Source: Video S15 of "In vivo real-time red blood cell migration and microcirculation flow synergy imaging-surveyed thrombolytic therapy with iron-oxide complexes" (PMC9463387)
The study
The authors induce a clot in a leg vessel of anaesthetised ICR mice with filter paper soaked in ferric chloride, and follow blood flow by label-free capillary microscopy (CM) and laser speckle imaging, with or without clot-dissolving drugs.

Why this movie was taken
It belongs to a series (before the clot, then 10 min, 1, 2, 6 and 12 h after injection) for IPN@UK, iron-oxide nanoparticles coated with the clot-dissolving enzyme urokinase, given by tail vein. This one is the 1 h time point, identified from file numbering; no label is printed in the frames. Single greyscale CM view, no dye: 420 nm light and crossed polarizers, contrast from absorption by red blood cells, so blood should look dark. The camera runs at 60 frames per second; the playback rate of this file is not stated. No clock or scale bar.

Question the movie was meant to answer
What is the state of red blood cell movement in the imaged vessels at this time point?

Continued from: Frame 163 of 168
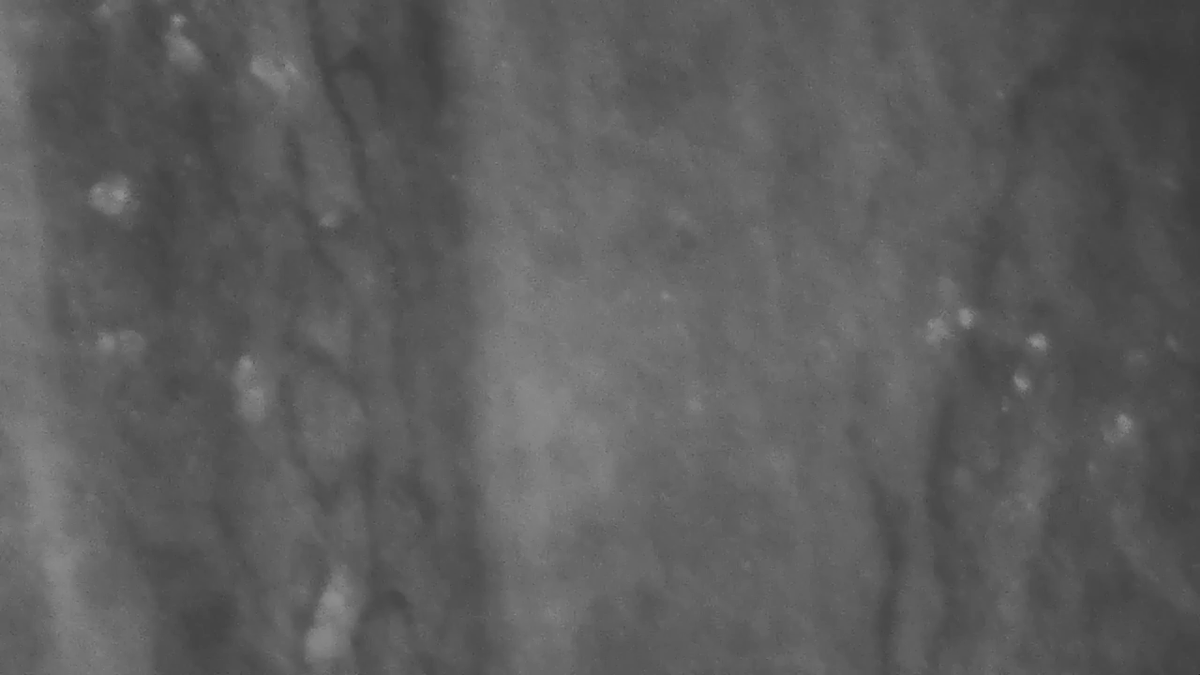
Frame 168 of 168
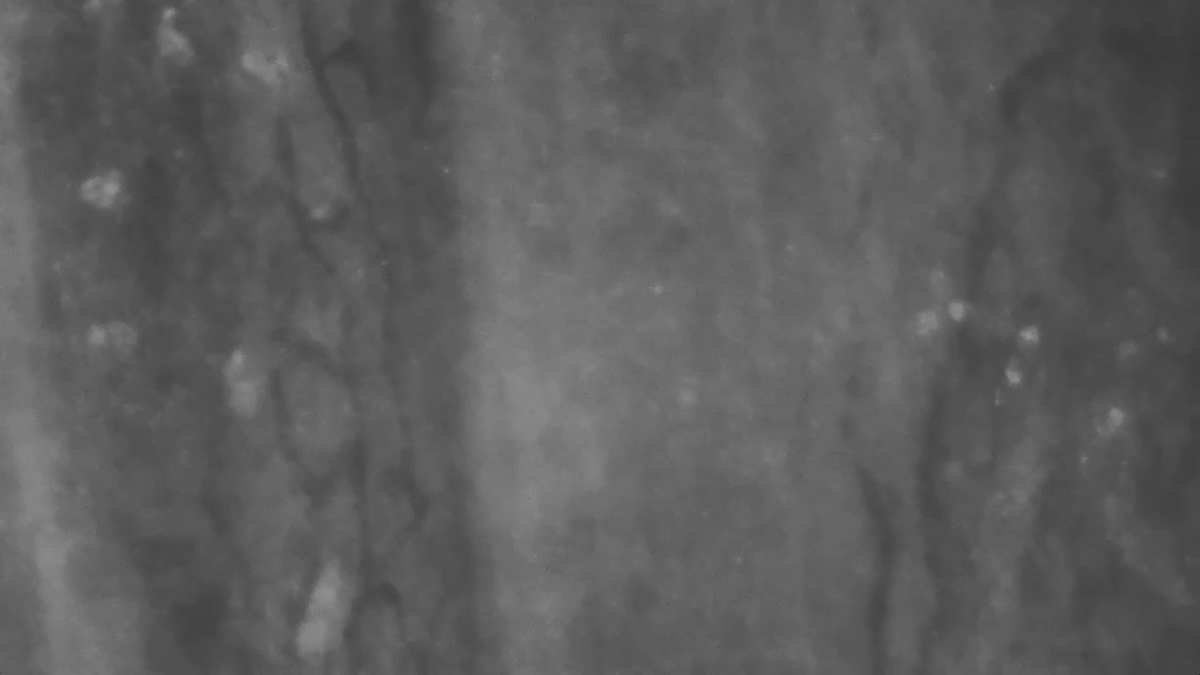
The limb tissue finishes settling along the vessels, then drifts mainly across them, and the red cells still show no transport of their own. Up to about frame 165 the remaining shift is mostly lengthwise; by frames 166-168 it is mostly sideways. Surface spots and both small vessels share it, so this is bulk movement, perhaps the tail of a breath or twitch.

As the slide dies away, the fine vessel beyond its side branch regains a dark, traceable course, and the network and far-side bend sharpen along with the surface spots. Its faintness at frame 163 was therefore blur, not red cell loss. No gap or dense segment leaves the junctions.

If every camera frame is included, the movie covers about 2.8 s. Throughout, the small vessels appear to hold red cells without resolved flow, which modestly favours stalled or very slow blood; a fast, even column remains possible. One hour after IPN@UK, reperfusion is not demonstrated here, and judging urokinase's effect needs the pre-clot and other time points.

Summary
Red cells in the mouse leg's vessels absorb 420 nm light, so a lumen holding blood looks dark. Ferric chloride clots block vessels with fibrin, platelets and trapped cells; urokinase should generate plasmin to dissolve the fibrin. Darkness shows blood is present, while flow needs a pattern moving relative to the tissue.

If all frames were kept at 60 per second, the movie lasts about 2.8 s. The limb swung across the vessels until about frame 10 (0.15 s), returned by frame 25 (0.4 s), swung out again until about frame 80 (1.3 s), and came back just past its start by frame 168. It also drifted lengthwise without returning. Rests near frames 75-96 (1.25-1.6 s) and 118-131 (1.95-2.2 s) separated faster steps, including a lengthwise slide that began near frame 159 (2.6 s). Breathing probably contributes, but the turns and steps were irregular. The fine vessel, its side branch, the thin network and the far-side vessel moved with the tissue. Their fading and sharpening followed blur, with no visible filling or emptying.

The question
The movie answers this partly. The small vessels appear to contain red cells, but no cell, gap or dense segment moved along them relative to the tissue. The two rests are the best evidence: with tissue motion removed, the vessels vary about as little as the tissue beside them, and the uneven darkness along the fine vessel is nearly the same at frames 85 and 125. The treatment group's pre-clot recording (Video 13) shows what visible flow looks like: trains of red cells separated by gaps advance frame by frame through several fine vessels. Nothing like that occurs here, which favours stalled or very slow blood. Some continuous dark vessels in that recording also show no moving pattern, however, so a fast, evenly packed column remains possible. The broad band, whose identity as a vessel is uncertain, gives no flow reading. Reperfusion at 1 h is therefore not demonstrated, and urokinase's effect cannot be judged from this field alone.

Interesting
First, the thin vessels branch and seem to form loops over the band (frames 60, 113 and 168). They could be superficial microvessels offering a bypass around the clot. I am fairly confident of the branching, but not of the bypass role. A plasma tracer with focal stacks would show connections and flow direction.

Second, the fine vessels are darker than most of the broad band, although one strip of the band near the side branch is just as dark. They may lie shallower, or stasis may have packed their red cells; alternatively, the band may not be a vessel. Confidence is high for the contrast, low for its cause. Laser speckle imaging of the same field, a second wavelength and a pre-clot view of the same vessels would help.

Third, limb motion combines sideways swings that reverse at least three times with one-way lengthwise drift. Breathing plus slow postural relaxation could explain this, with moderate confidence that more than one component exists. Synchronised respiration and ECG recording would test it.

